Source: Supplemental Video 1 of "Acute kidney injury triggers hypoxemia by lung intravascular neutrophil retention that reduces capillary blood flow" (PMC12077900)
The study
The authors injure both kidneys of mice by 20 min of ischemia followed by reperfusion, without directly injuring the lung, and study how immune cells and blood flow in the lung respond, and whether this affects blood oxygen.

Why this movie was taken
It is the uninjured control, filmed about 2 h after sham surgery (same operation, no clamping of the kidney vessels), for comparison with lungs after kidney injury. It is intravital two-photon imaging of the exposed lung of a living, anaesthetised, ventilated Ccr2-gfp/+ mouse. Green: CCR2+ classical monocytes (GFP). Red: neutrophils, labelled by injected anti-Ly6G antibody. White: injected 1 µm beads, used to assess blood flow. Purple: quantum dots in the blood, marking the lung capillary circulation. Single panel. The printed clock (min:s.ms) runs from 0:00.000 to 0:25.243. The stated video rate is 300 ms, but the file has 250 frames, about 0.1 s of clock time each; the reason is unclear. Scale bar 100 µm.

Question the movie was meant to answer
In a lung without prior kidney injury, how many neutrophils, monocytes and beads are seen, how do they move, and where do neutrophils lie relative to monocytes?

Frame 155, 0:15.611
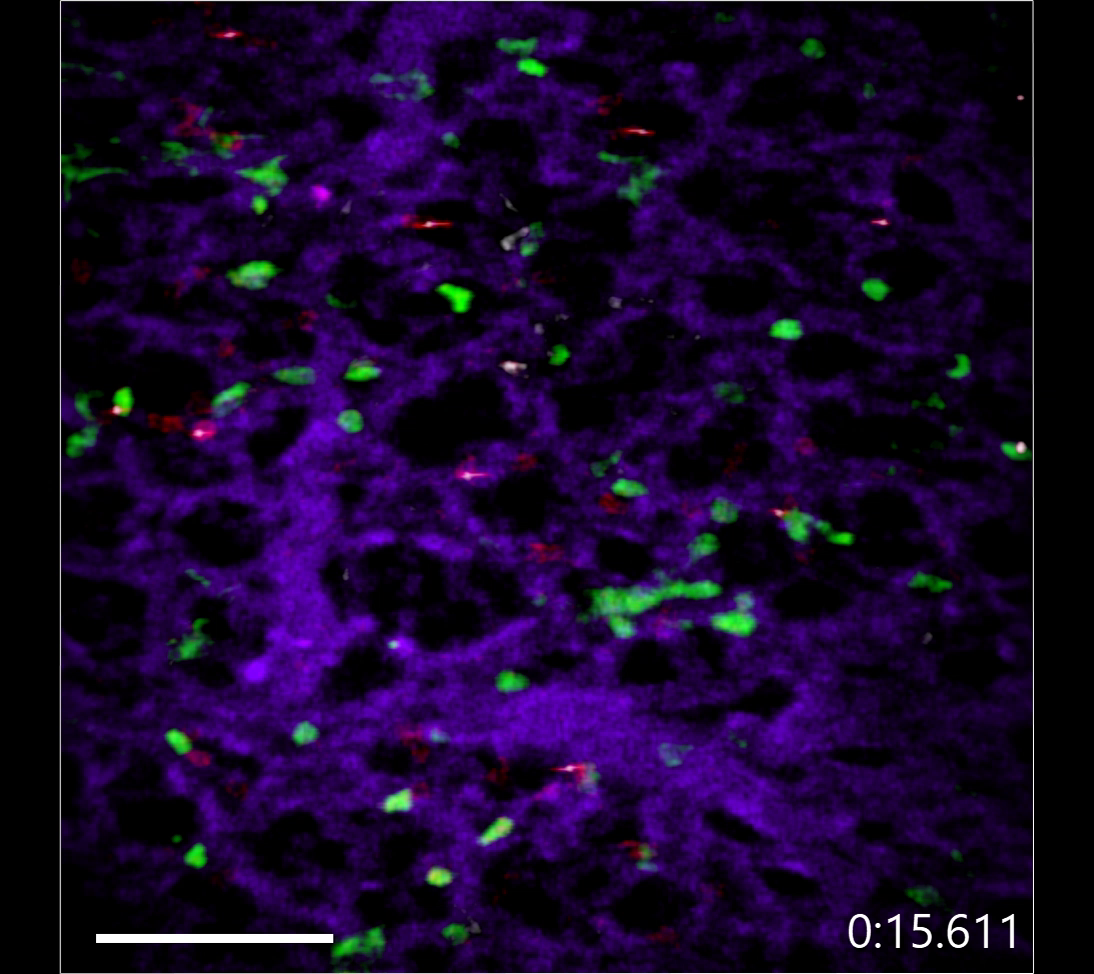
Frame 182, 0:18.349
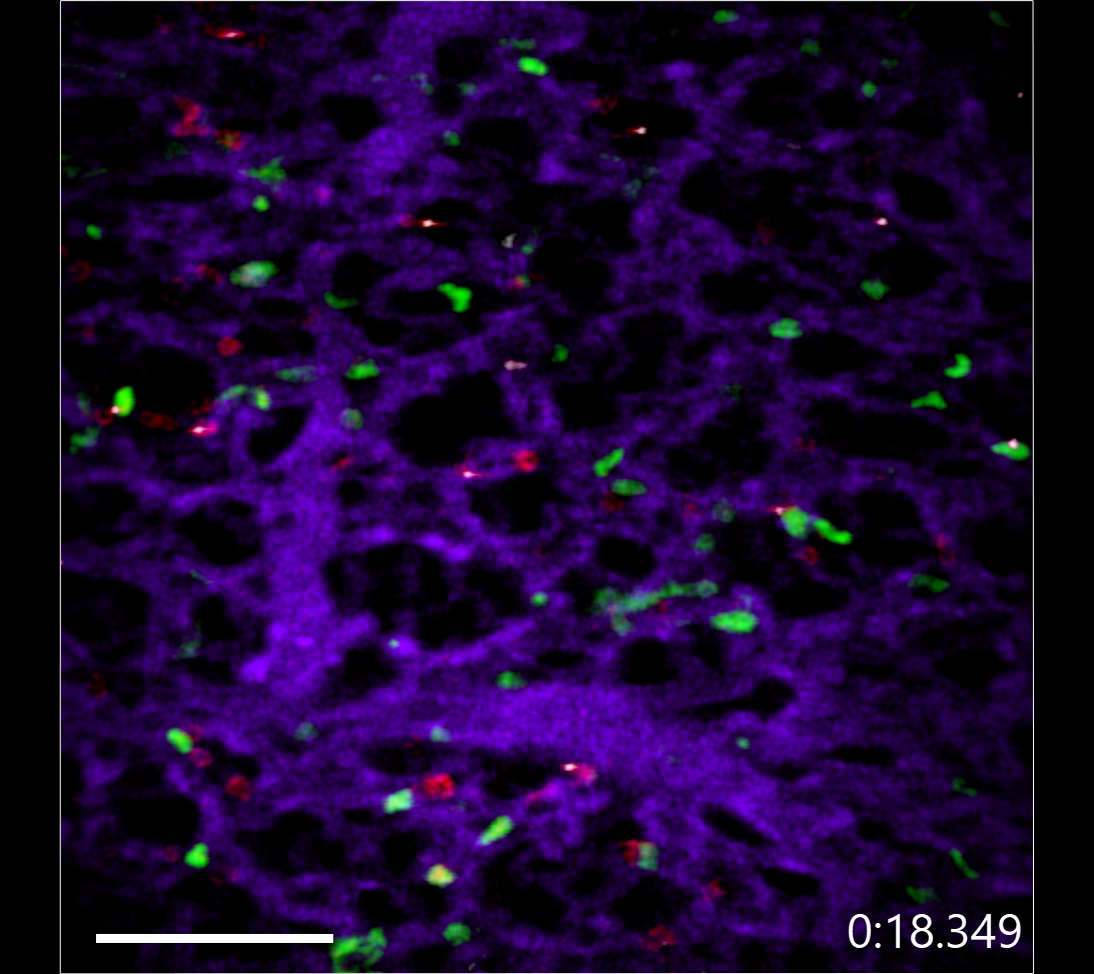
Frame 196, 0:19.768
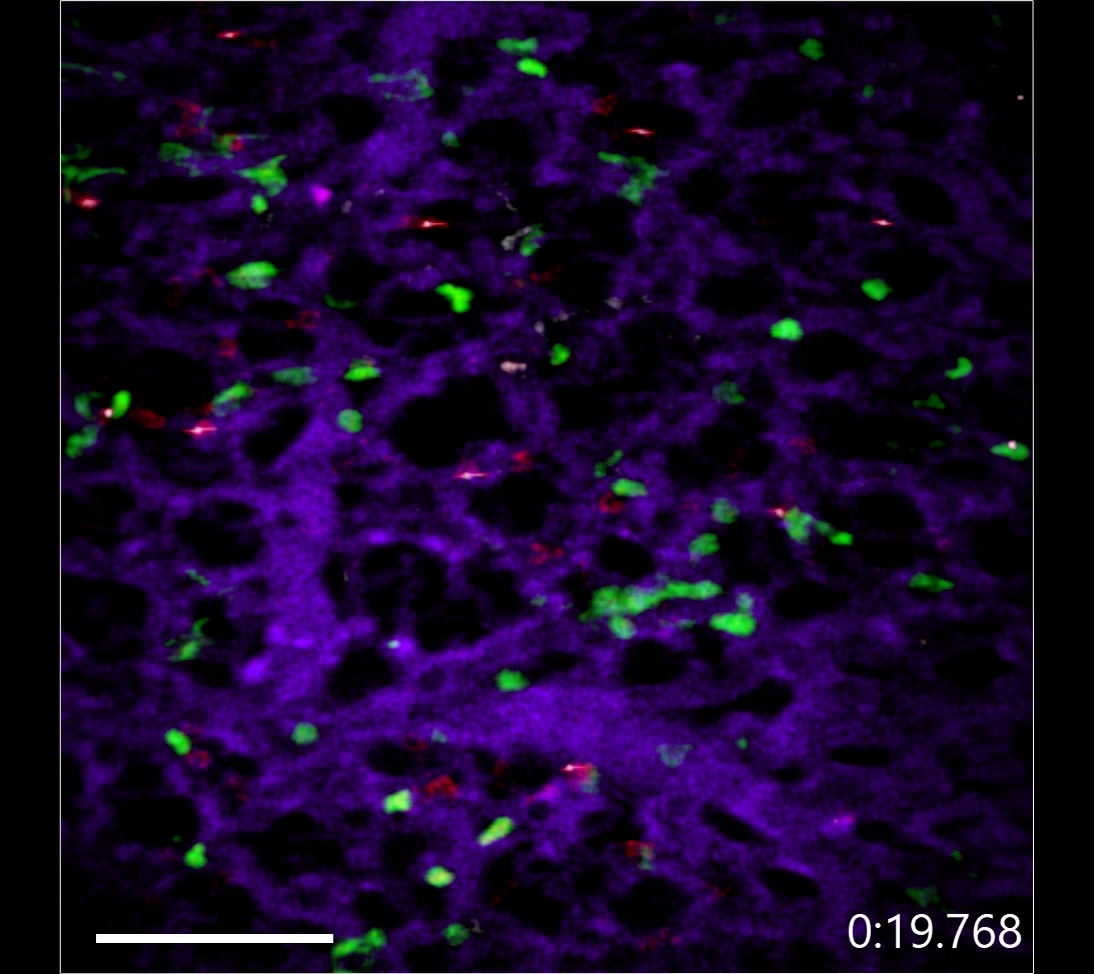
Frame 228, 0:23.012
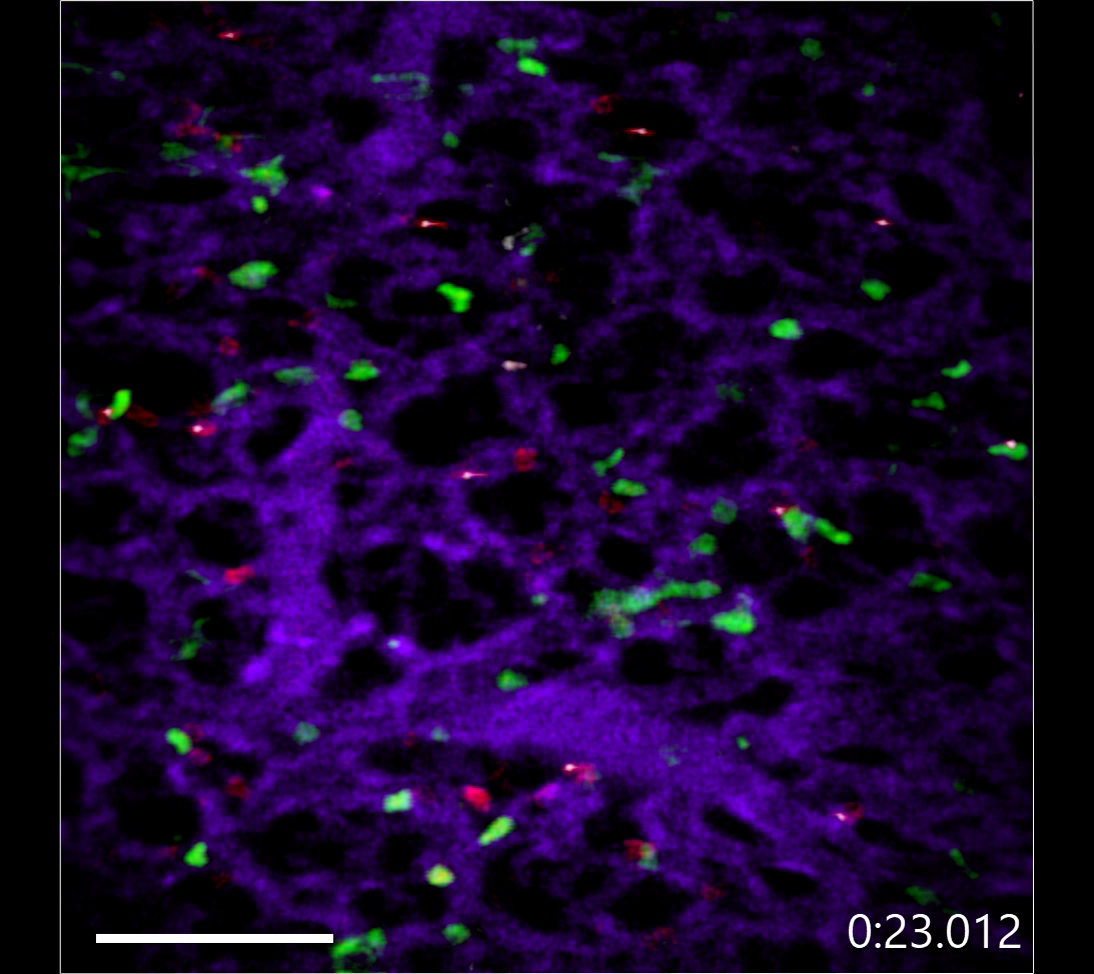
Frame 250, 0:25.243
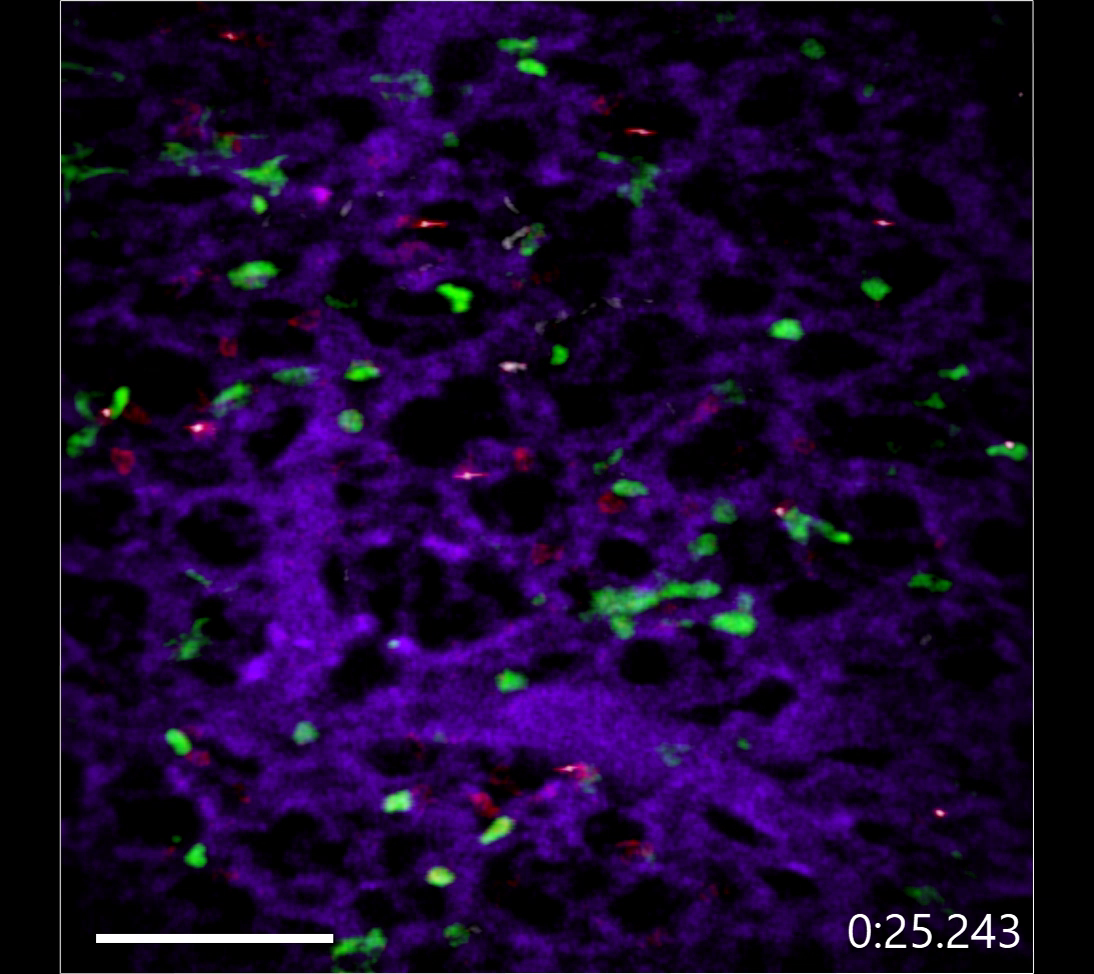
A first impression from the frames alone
Beads ride on moving neutrophils, so the flow tracer becomes a cell tag. Seen in frames and notes: a bead moves about 55 µm with its neutrophil and leaves the field with it. A second pair rests for several seconds, then jumps about 30 µm together. Most other bead-like points stay fixed, often on leukocytes. Established: neutrophils can phagocytose micrometre-sized particles. Inference: stationary beads may report how many leukocytes are held, not how many capillaries are blocked, so any bead difference after kidney injury could partly reflect neutrophil number.

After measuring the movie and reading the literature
Some flow beads travel with white blood cells
In one movie of an uninjured mouse lung, five of six bright tracer beads seen moving or arriving did so together with a white blood cell, so a count of "static beads" may partly count held cells rather than only slowed blood flow.

What is untested comes first: the files have no z, so binding and uptake cannot be shown, and no count of free against cell-associated beads exists for all fields.

The observation is real. In the sham lung a neutrophil with a bright bead pauses by a round GFP+ cell, then moves left and leaves. The bead covers about 69 µm in 0.7 s, 55 µm of it between frames 190 and 192, with red cell signal beside it before and after. Near the broad vessel a second bead rests beside a dim red ring-shaped cell for about 4.5 s, then jumps about 30 µm. There the cell cannot be separated from the bead's red glow after the jump.

I found four more events. A third neutrophil moves with a bead, and a fourth appears with one and drifts with it. A GFP+ monocyte slides away with a bead at its end. The sixth speaks against riding: the monocyte was already at the field edge when the bead came in and settled on it. So of six events three are clear co-movement, one is partly clear, one was first seen already paired, and one is a bead arriving at a cell. Free beads at flow speed would be smeared and faint, so they are under-counted. Two of five testable stationary sham beads had no cell signal.

In the injured lung 59 of 66 static beads have neutrophil signal nearby, against 31% at random vascular points; monocytes are not enriched (6 of 66, 9% against 7.5%). This fits beads held on neutrophils, but also beads and neutrophils collecting in the same blocked capillaries, and bead glow may add to it. One bead crept without an obvious cell. I did not show a bead travelling with a cell in this movie.

The source paper reads beads only as flow. The rise in Fig 2C and the fall after neutrophil depletion in Fig 3E are predicted by both explanations. The hypoxaemia and its rescue do not rest on beads, so the main claim is not overturned; the beads are just less independent as a flow measure.

Neutrophils carrying particles in lung vessels are known (PMC8089477). What remains new is seeing it with plain flow beads inside a flow assay. The decisive step is to reclassify static beads in z-stacks as cell-associated or free and compare only free ones, or to measure labelled red-cell speed.

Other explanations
1. Plugging: a neutrophil blocks a capillary, a free bead stacks behind it, and both leave when it clears. For: pair 2 starts with the bead 6-8 µm off the red lobe and they leave together. Against: pair 1 stays together over 69 µm; monocyte A keeps its bead. About 12% for the clear events, about 30% for pair 2, and about as likely as attachment for static beads after injury, where a check cannot separate them.
2. Bleed-through, streak or glow making a bead look red. For: isolated beads have red streaks; brighter beads after injury could have wider glow and inflate 59 of 66. Against, for the moving pairs: bodies lie several µm off the bead, and monocytes are green. About 3% for the clear events; partial contribution possible in a check although streak rows were excluded.
3. White spots are antibody or quantum-dot aggregates, not beads; white is a display colour. Quantum-dot clusters in lung microvessels are reported (PMC11615809). Not excluded; about 7%.
4. Chance overlap. Made unlikely by joint motion; for static beads 89% against 31%, with an unmatched null.

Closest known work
Nearest: PMC8089477 (opened in part): in lung intravital imaging, marginated neutrophils capture intravenous heat-inactivated E. coli within seconds and circulating neutrophils carrying E. coli stop in the microvessels. Same: neutrophils carry blood-borne particles in lung vessels. Differs: bacterial particles, and no flow tracer.
PMC10144907 (opened in part): injected polystyrene particles alter neutrophil adhesion in mice, with phagocytosis proposed. Differs: mesentery, therapeutic aim.
PMC11615809 (opened in part): lung blood velocity from tracking tracer beads (baseline 197.8 µm/s). Differs: moving-bead speed, not a static-bead count.
PMC12077900 (source, opened): same data, flow reading only.
Left as new: plain 1 µm flow beads seen travelling with leukocytes within a lung flow assay, and the resulting ambiguity of a static-bead count. No paper stating this was found in 8 title/abstract searches, which is a limited search.

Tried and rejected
Drift and repeated frames: rejected. First white-spot detector in the injured lung also counted speckle and monocytes (65 per frame), so not used as a bead count. Transient white events in Video 2 as riding beads: many are GFP+ monocytes looking pale in bright blood; rejected. Ring test in sham: only 5 bead peaks passed, 3 with red, 2 with neither; too few. Monocyte A's separation after f25: contaminated by a neighbouring bead. Strict red mask for pair 2 at f195-200: failed over bright purple; judged by eye. My earlier wording that every moving or arriving bead travelled with a cell: withdrawn, because monocyte B was there before its bead.

